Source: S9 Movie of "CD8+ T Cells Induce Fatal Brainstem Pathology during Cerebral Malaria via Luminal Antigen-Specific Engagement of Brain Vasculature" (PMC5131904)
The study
The authors use intravital two-photon microscopy and other methods in mice infected with Plasmodium berghei ANKA, a model of cerebral malaria, to study how immune cells behave at brain blood vessels and what this has to do with the disease.

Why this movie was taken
It tests an intravenous mixture of antibodies against the adhesion molecules LFA-1 and VLA-4. A mouse was given 10^4 naive mCerulean+ OT-I CD8+ T cells, then infected with parasites expressing OVA (which OT-I cells recognise) and mCherry. On day 6 of infection the same site was filmed through a thinned skull window, before and after the antibodies. Green: the OT-I T cells (labelled CTLs). Red: blood vessels filled with Evans blue. Single panel, projection of a 3D time lapse; meninges and superficial neocortex. Text cards and labels mark the stages; the file opens on a title card. Printed clock in h:min, last frame 01:20; the text describes about 30 min of imaging before and 30 min after treatment. Scale bar 50 µm.

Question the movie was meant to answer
Does giving these antibodies change the number, position or movement of the T cells in and around the brain vessels, and if so, which cells and how soon?

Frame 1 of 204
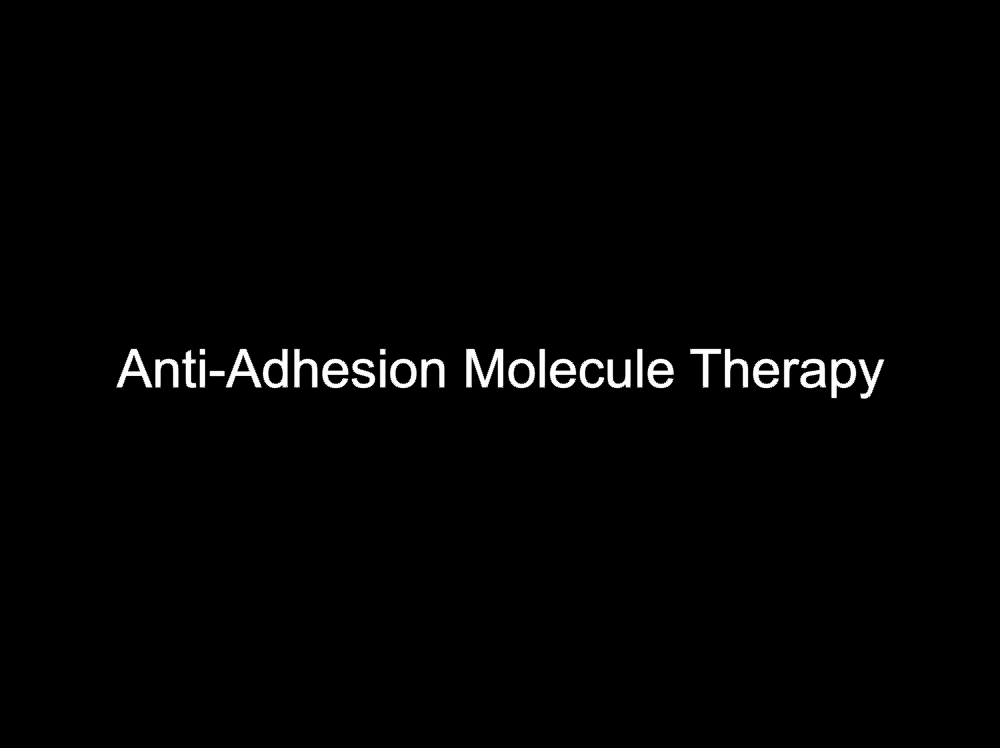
By day 6 of P. berghei ANKA infection, the transferred OT-I CD8+ T cells should have met parasite-derived OVA in the spleen, multiplied and become cytotoxic effectors that circulate through the brain. In other work, inflamed brain endothelium displays ICAM-1 and VCAM-1, and can cross-present parasite antigen on MHC class I. T cells hold on to it through two integrins: LFA-1, which binds ICAM-1, and VLA-4, which binds VCAM-1. These bonds resist the shear of flowing blood and let a cell arrest, crawl along the lumen and sometimes cross the wall into the perivascular space.

The antibodies reach the blood side first, so they test whether attachment there needs continuous integrin binding. If it does, luminal cells should let go and be swept off within minutes, while cells already outside the vessel should probably stay, since they face no flow and may move with little integrin help. Evans blue outlines the plasma, so it helps separate these two groups, although a projection can lay an outside cell over a vessel.

The frame is only the title card, "Anti-Adhesion Molecule Therapy". It shows no cells or vessels, so the number, position and movement of the T cells before treatment are still unknown.

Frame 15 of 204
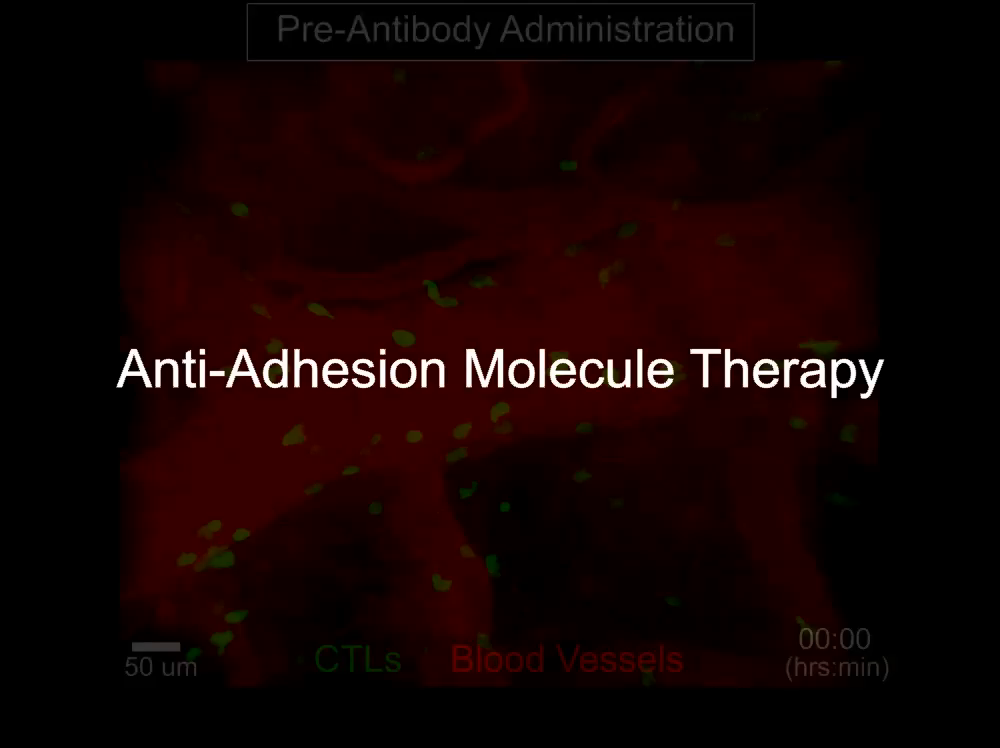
Before any antibody, at 00:00, several dozen OT-I CTLs already occupy this site, so the effectors have expanded and reached the brain vessels by day 6. Many overlie a wide Evans blue-filled vessel, probably a large meningeal or pial vein given its breadth of well over 100 µm, and its branches. Several line its margin or gather in small groups there, while a few sit over the darker tissue between vessels and are probably extravascular.

The cells appear as discrete, compact bodies, whereas cells carried freely in blood would usually smear or be missed during a scan. That suggests most over the vessel are held at its wall, as expected if LFA-1 and VLA-4 engage endothelial ligands. Some are elongated with a tapered end, a shape typical of crawling T cells, but one time point cannot show movement. Nor can the projection tell luminal from perivascular cells. The picture is still fading in, so its dimness says nothing about cell number or perfusion.

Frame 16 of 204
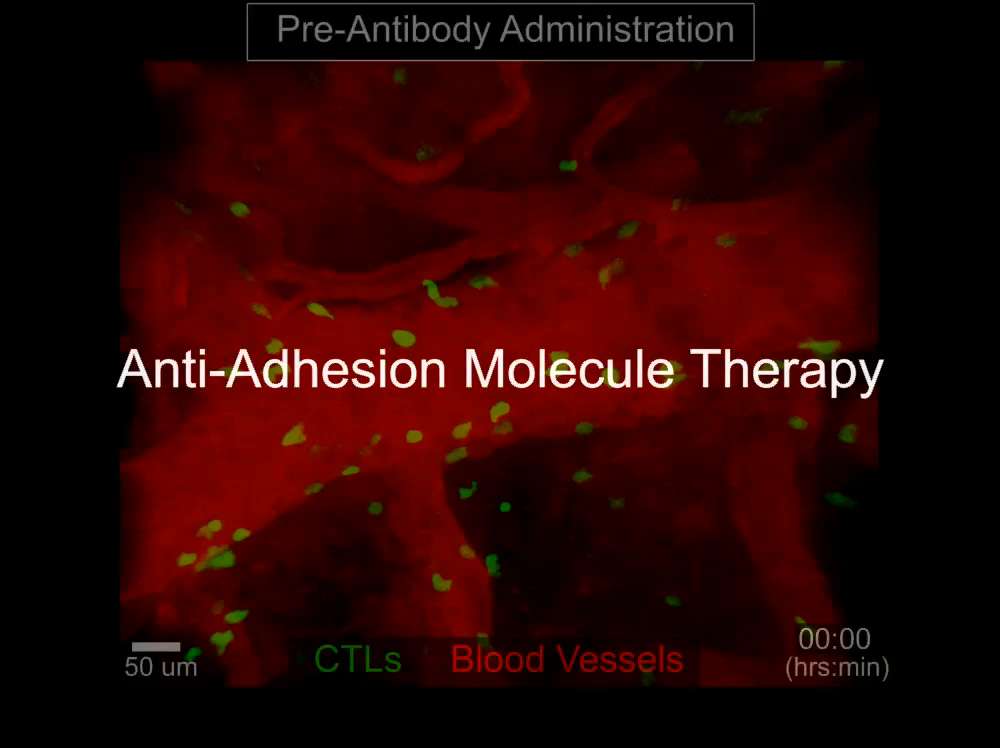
No time has passed for the CTLs: the clock still reads 00:00, and every cell keeps its place and shape while the picture fades in. This is therefore still the pre-antibody baseline, and neither movement nor adhesion can be judged yet.

The clearer view does sharpen the anatomy. Evans blue fills the broad vessel, its side branches and several narrower vessels, and the tissue between them is darker but not dye-free: a diffuse haze lies over it, reaching roughly a quarter to a third of the signal in the broad vessel. It could be plasma that has leaked, which this disease can cause, or out-of-focus signal from dye above or below, so barrier integrity cannot be judged from this one time point. CTLs are most numerous over the broad vessel and along its edges, and sparse on the narrower vessels. That fits the venous preference seen in other inflamed tissues, where venular endothelium displays more ICAM-1 and VCAM-1, but the broad vessel also simply offers more wall. Cells overlapping the dye could still be inside it, or outside and above or below it.

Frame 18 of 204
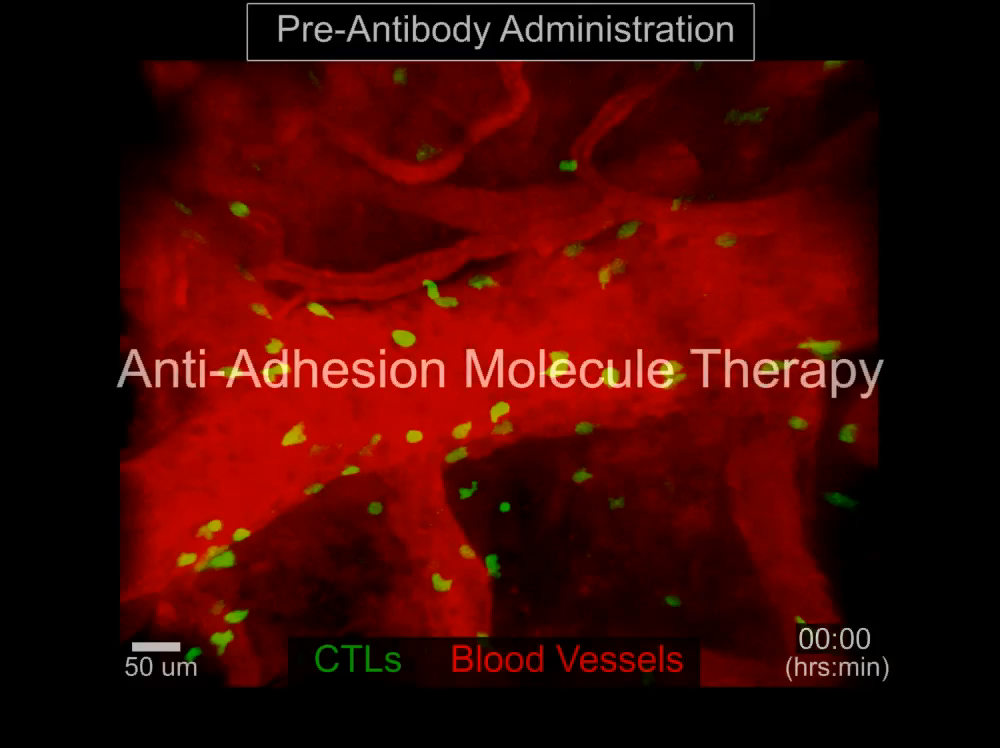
The CTLs have had no time to act: the clock still reads 00:00 and each cell keeps its place and outline, so the brighter signal from cells and plasma is only the picture fading in. This remains the single pre-antibody time point, and it cannot yet separate crawling from arrest.

The clearer view shows that the CTLs differ in shape. Several over the broad vessel are rounded or oval, others taper to one end, and one at its upper margin is long and bent. Between the vessels, a few look irregular, with short projections. Such a mix would fit some cells being firmly arrested and others crawling or probing, but shape alone does not prove either.

Small dark patches also mottle the Evans blue in the broad vessel. They could be unlabelled leukocytes on the wall that exclude the dye, although uneven signal could look similar. If so, the labelled OT-I cells are only part of the adherent population.

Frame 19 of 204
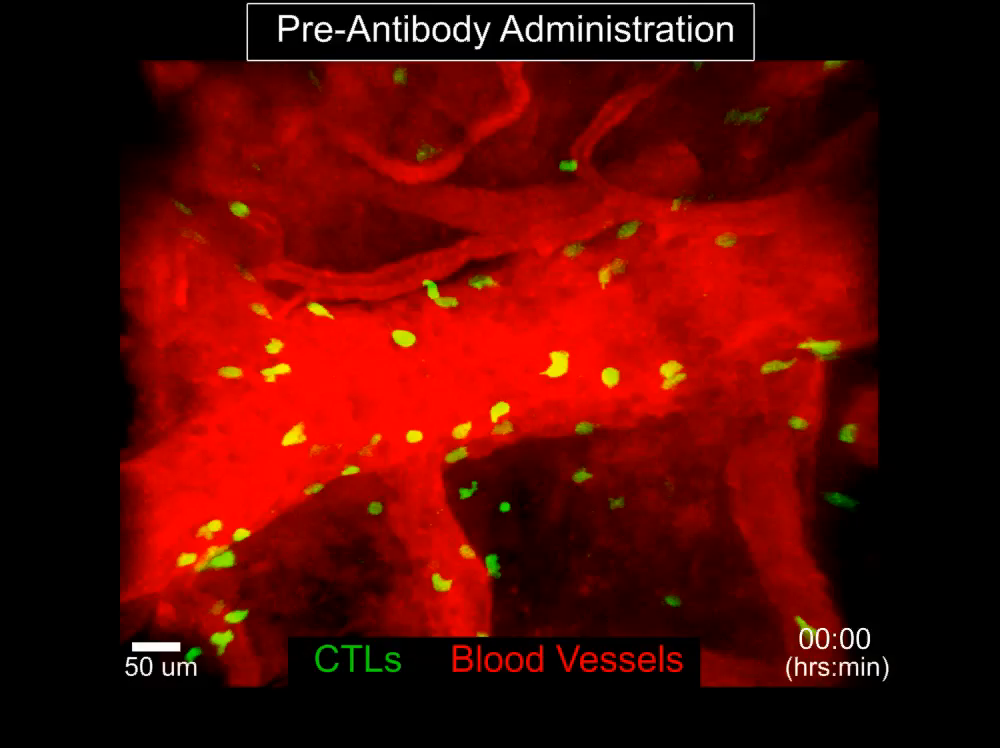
The CTLs have still had no time to move: the clock remains at 00:00, every cell holds its place and outline, and the brighter signal is only the end of the fade-in. This is the full pre-antibody baseline, roughly 60 CTLs, against which any later loss can be judged.

With the title gone, more CTLs can be seen over the middle of the broad vessel, including rounded, angular and lobed bodies, some probably two cells in contact. The wall therefore holds cells across its whole face as well as at its margins. The long, bent cell I described at the upper margin may also be two touching cells.

Near the lower edge of the broad vessel, a CTL with little dye overlap sits beside others overlying the plasma. That could be a perivascular cell next to luminal ones, but the projection cannot confirm it. If so, the antibodies might affect such close neighbours differently.

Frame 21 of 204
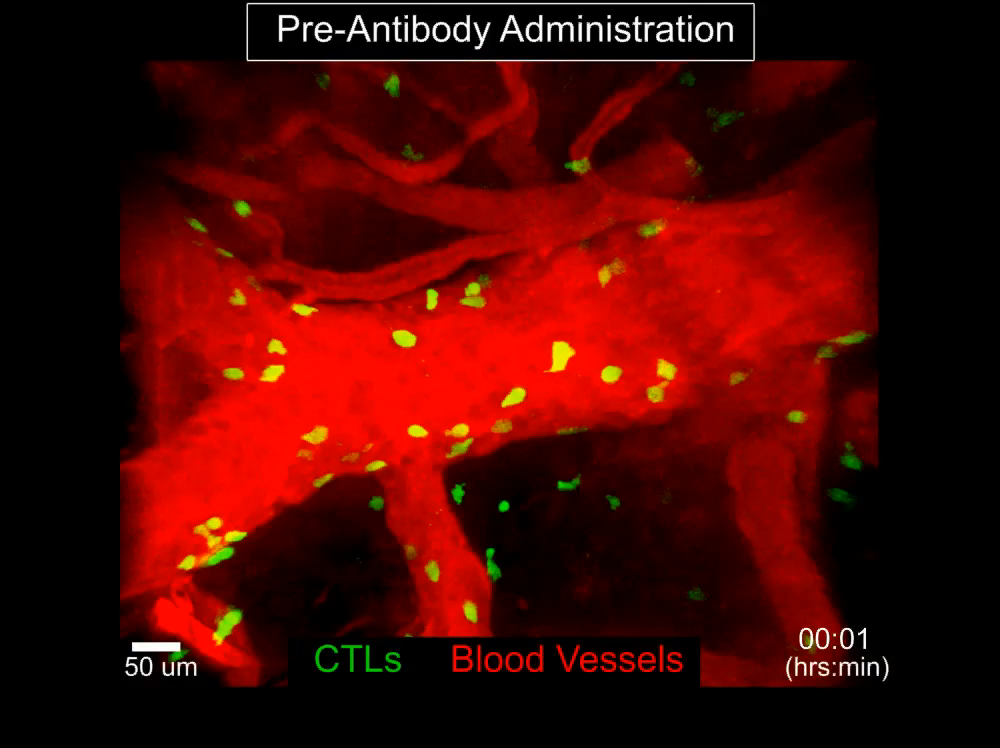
Before antibody, the CTLs at this site are a mix of arrested and crawling cells. By 00:01 an oval cell and a rounded cell on the broad vessel have hardly moved, while two others there appear to have shifted about 20 µm, if I have matched them correctly across this one step. That is within the range of T cell crawling and vastly slower than blood flow, so these cells are probably held at the wall by adhesions they make and release. The stationary cells and vessel edges rule out whole-tissue drift as the cause.

One clustered body on the broad vessel opens into two cells, and the bent one at its upper margin also separates, supporting two touching cells. Between vessels, one round CTL stays put while its irregular neighbours shift.

The intervening tissue is now darker. Leaked dye would not clear this fast, so the earlier haze was probably mostly out-of-focus signal, perhaps from a change in imaged depth. CTL numbers look similar.

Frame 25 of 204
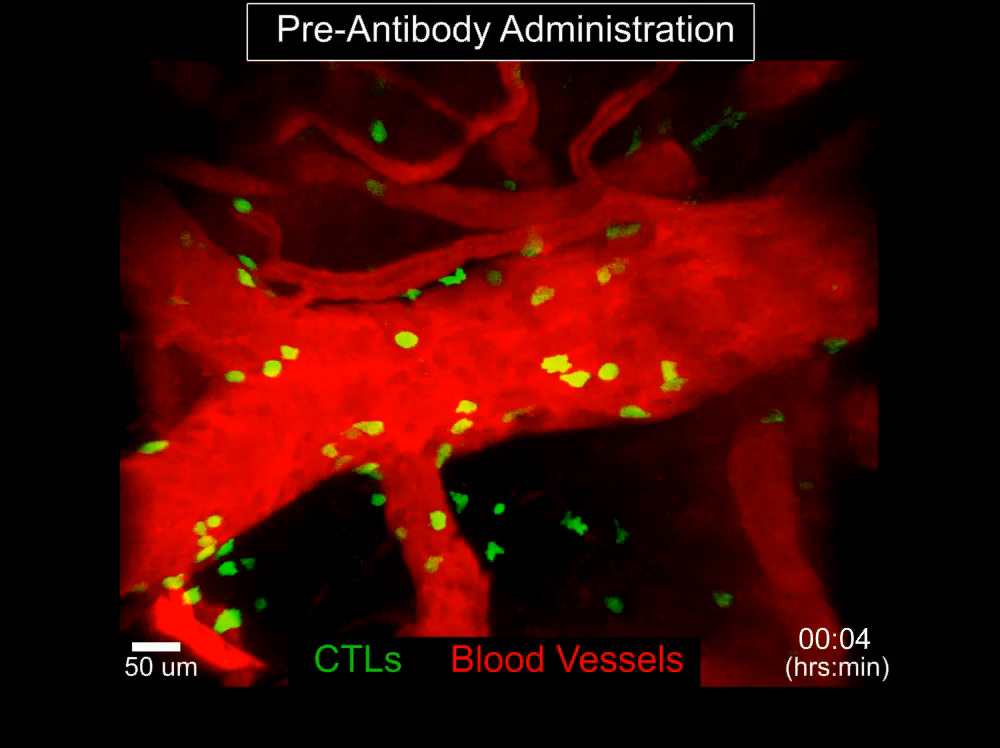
Before treatment, the OT-I CTLs both arrest and crawl, on the vessels and outside them. On the broad vessel, an oval cell and a rounded cell keep their places through 00:04, while an angular cell and an oval neighbour come together, merge in outline and then show as two bodies again. They may be brushing past each other, though I cannot say which is which afterwards. Another touching pair stays together and changes shape.

Between the vessels, an irregular CTL throws out several projections and moves roughly 40 µm in about 3 minutes, while a round cell close by barely moves. With little plasma dye around them, both are probably extravascular. The moving cell's speed fits actin-driven migration, which in other tissues often needs little integrin adhesion.

Beside the lower cluster, more CTLs now lie clear of the dye. They may be spreading through the perivascular space, but I cannot trace any of them across a wall. CTL numbers remain broadly similar, so turnover has not emptied the vessel before antibody.

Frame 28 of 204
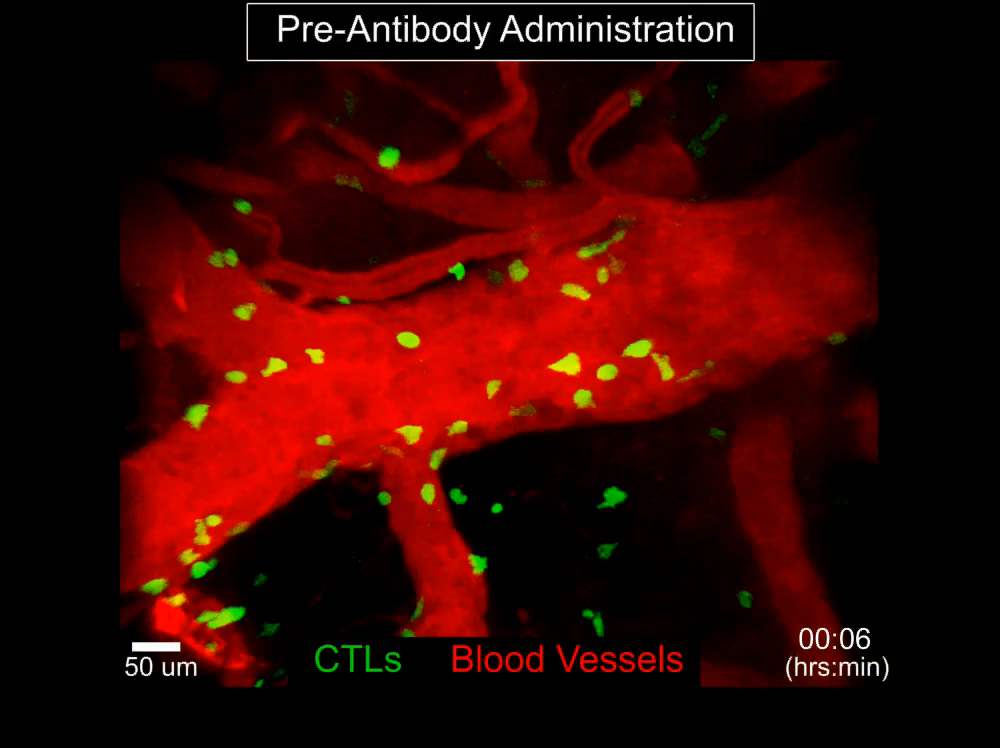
Before antibody, the CTLs crawl in different directions on the broad vessel, so their own motility rather than blood flow is driving the movement. Between 00:04 and 00:06, the angular cell's neighbour appears to slide past the arrested rounded cell and move on about 70 µm, while a cell at the lower margin goes roughly 50 µm the other way, if I have matched them correctly. The oval and rounded cells still hold their places, so firm arrest and fast crawling coexist at one wall. The touching pair I described as staying together separates, and one partner becomes long and thin.

Between vessels, the irregular CTL advances about 45 µm with a trailing tail, probably a uropod, while its round neighbour stays put. Another extravascular CTL reaches the edge of the branch vessel and partly overlaps it, probably against its outer wall; I see no crossing. CTL numbers remain similar.

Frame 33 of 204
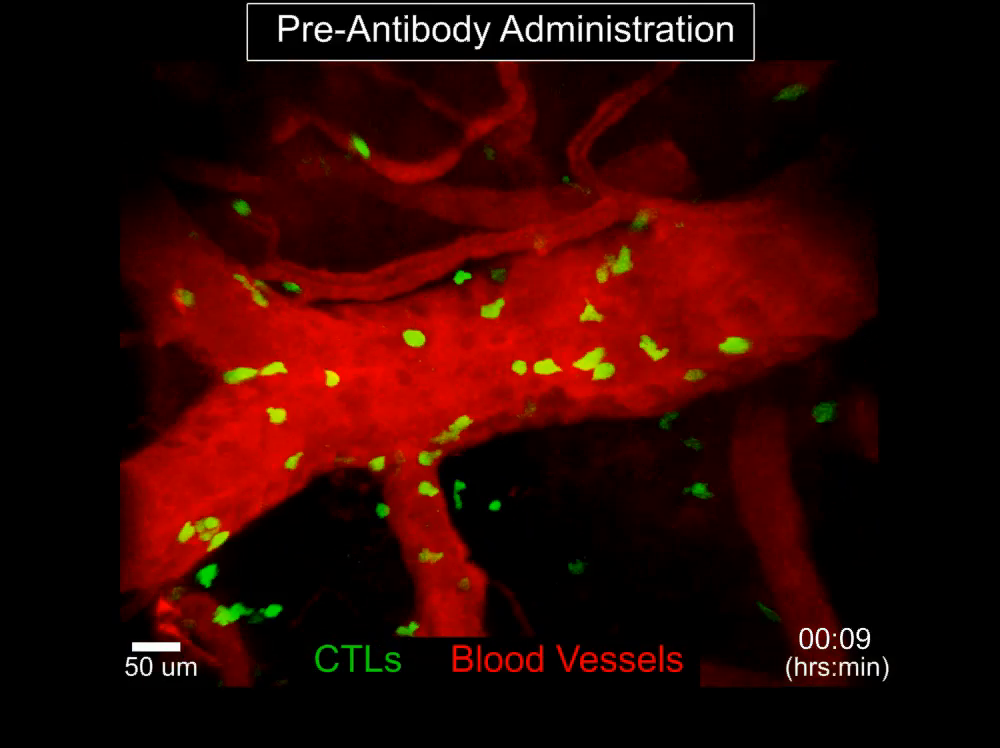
Before antibody, the CTLs keep patrolling at high speed while the site stays populated. On the broad vessel, the cell that passed the arrested rounded cell goes on about 100 µm between 00:06 and 00:09 in even steps of roughly 30-35 µm per minute, so it is migrating steadily rather than being flushed by flow. Another moves from the vessel margin onto its face, about 85 µm, while the isolated oval cell and the rounded cell still hold their places. Fast crawling at a sheared wall probably needs integrin bonds to form and break quickly.

Outside the vessels, the irregular CTL covers roughly 90 µm toward the far branch, as fast as the vessel-associated cells, and its round neighbour stays put. The CTL at the edge of the nearer branch slides about 50 µm over its face and its signal overlaps the dye. That fits crawling on the outer, perivascular surface, although the projection cannot exclude entry into the lumen. Numbers remain broadly similar, though cells could still be exchanged with vessel segments beyond the imaged area.

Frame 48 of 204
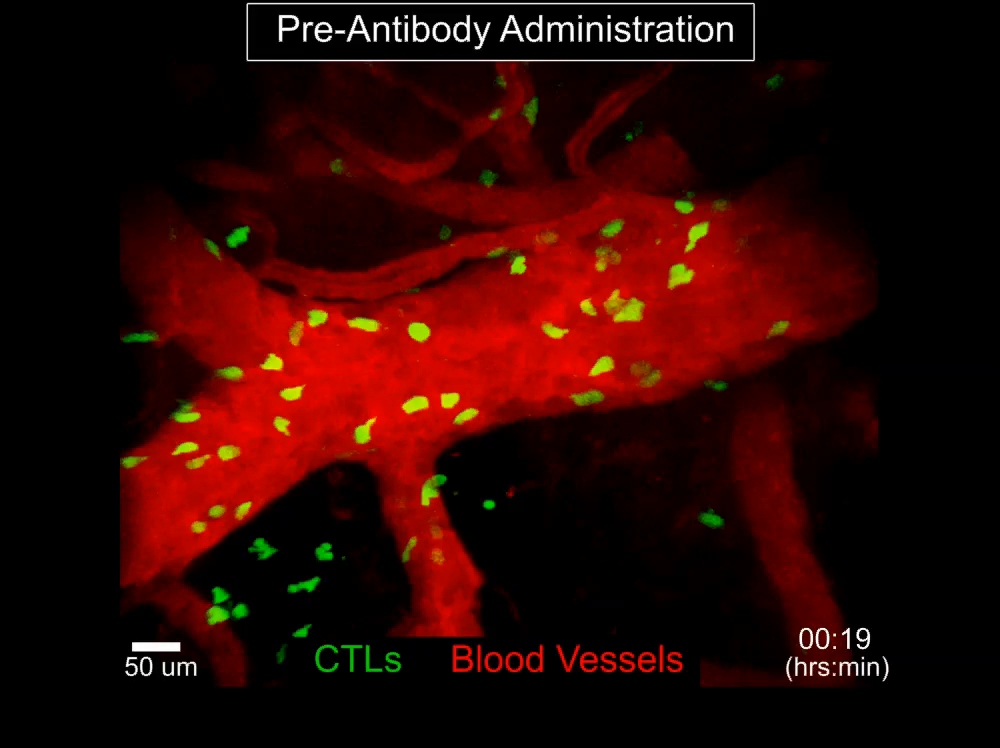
Over ten more minutes before antibody, most CTLs reshuffle while their total stays broadly similar, so the attached population is stable although most individual positions are not. On the broad vessel, the lower-margin cluster loosens, more cells occupy the wall beyond it, and the central group drifts apart. A minority stays anchored. The isolated oval cell does not move, and the rounded cell also appears to keep its place, although fast crawlers brush against it around 00:08–00:10 and it becomes more elongated by 00:19. Two dim cells at the lower margin hold their positions from about 00:14. Integrin bonds thus seem to turn over within minutes in most cells but to persist in a few, perhaps those engaging antigen on the endothelium. CTLs now lie at the edge of the imaged area, so I cannot exclude exchange with neighbouring vessel segments.

Outside the plasma dye, the CTLs beside the lower cluster spread through the tissue, joined by one that appears to leave the margin of the nearer branch. That cell was probably already perivascular, since I see no crossing. The small round extravascular cell stays put and barely changes shape, so it may be resting, tethered or dying.

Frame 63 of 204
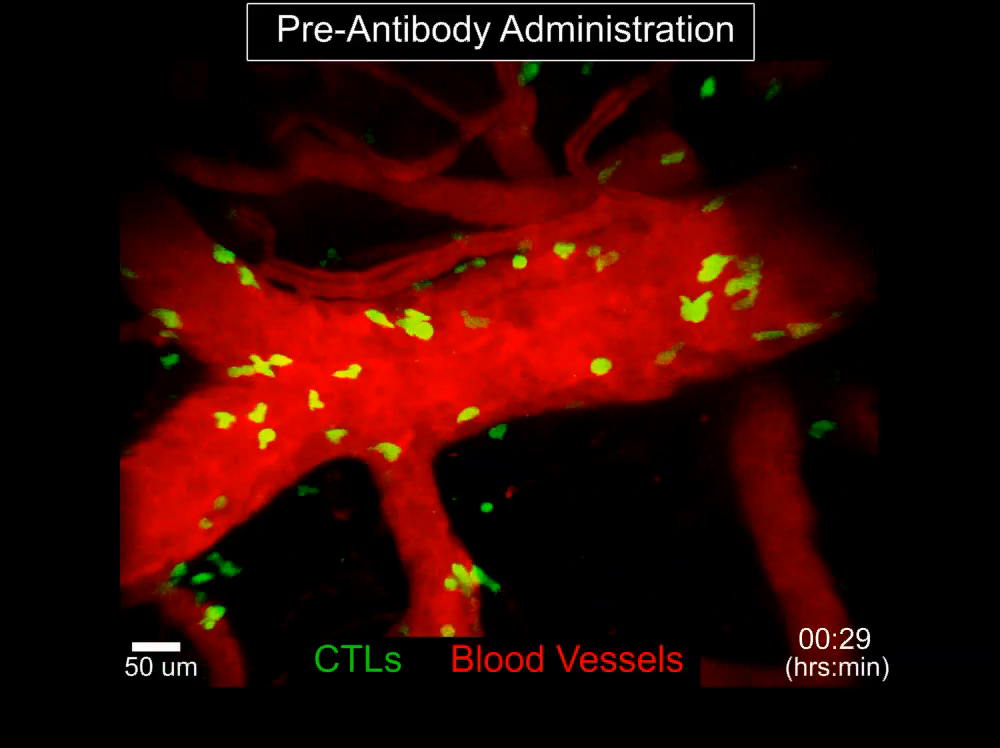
Close to the end of the 30-minute baseline, the CTLs remain numerous, at about 60, but meet and part continually. On the broad vessel, separate cells converge into a tight clump between 00:24 and 00:26, then loosen by 00:29. Cells outside the dye also regroup, in the corner beside the small lower vessel. Shared antigen, chemokine or an unlabelled presenting cell could draw them together, but chance encounters along common routes are also possible.

On the nearer branch, one CTL crawls about 100 µm from 00:22 to 00:28 and meets another coming the opposite way, so blood flow is not setting direction. A member of this group now protrudes past the dye edge. It is probably on the outer wall, but I cannot confirm crossing.

The anchored minority persists. The oval cell and the two dim lower-margin cells stay in place, and the rounded cell, elongated until about 00:23, sways by no more than about 15 µm and rounds up again. Other CTLs touch the oval and rounded cells and move on, so their anchorage outlasts these contacts, perhaps through antigen-driven arrest.

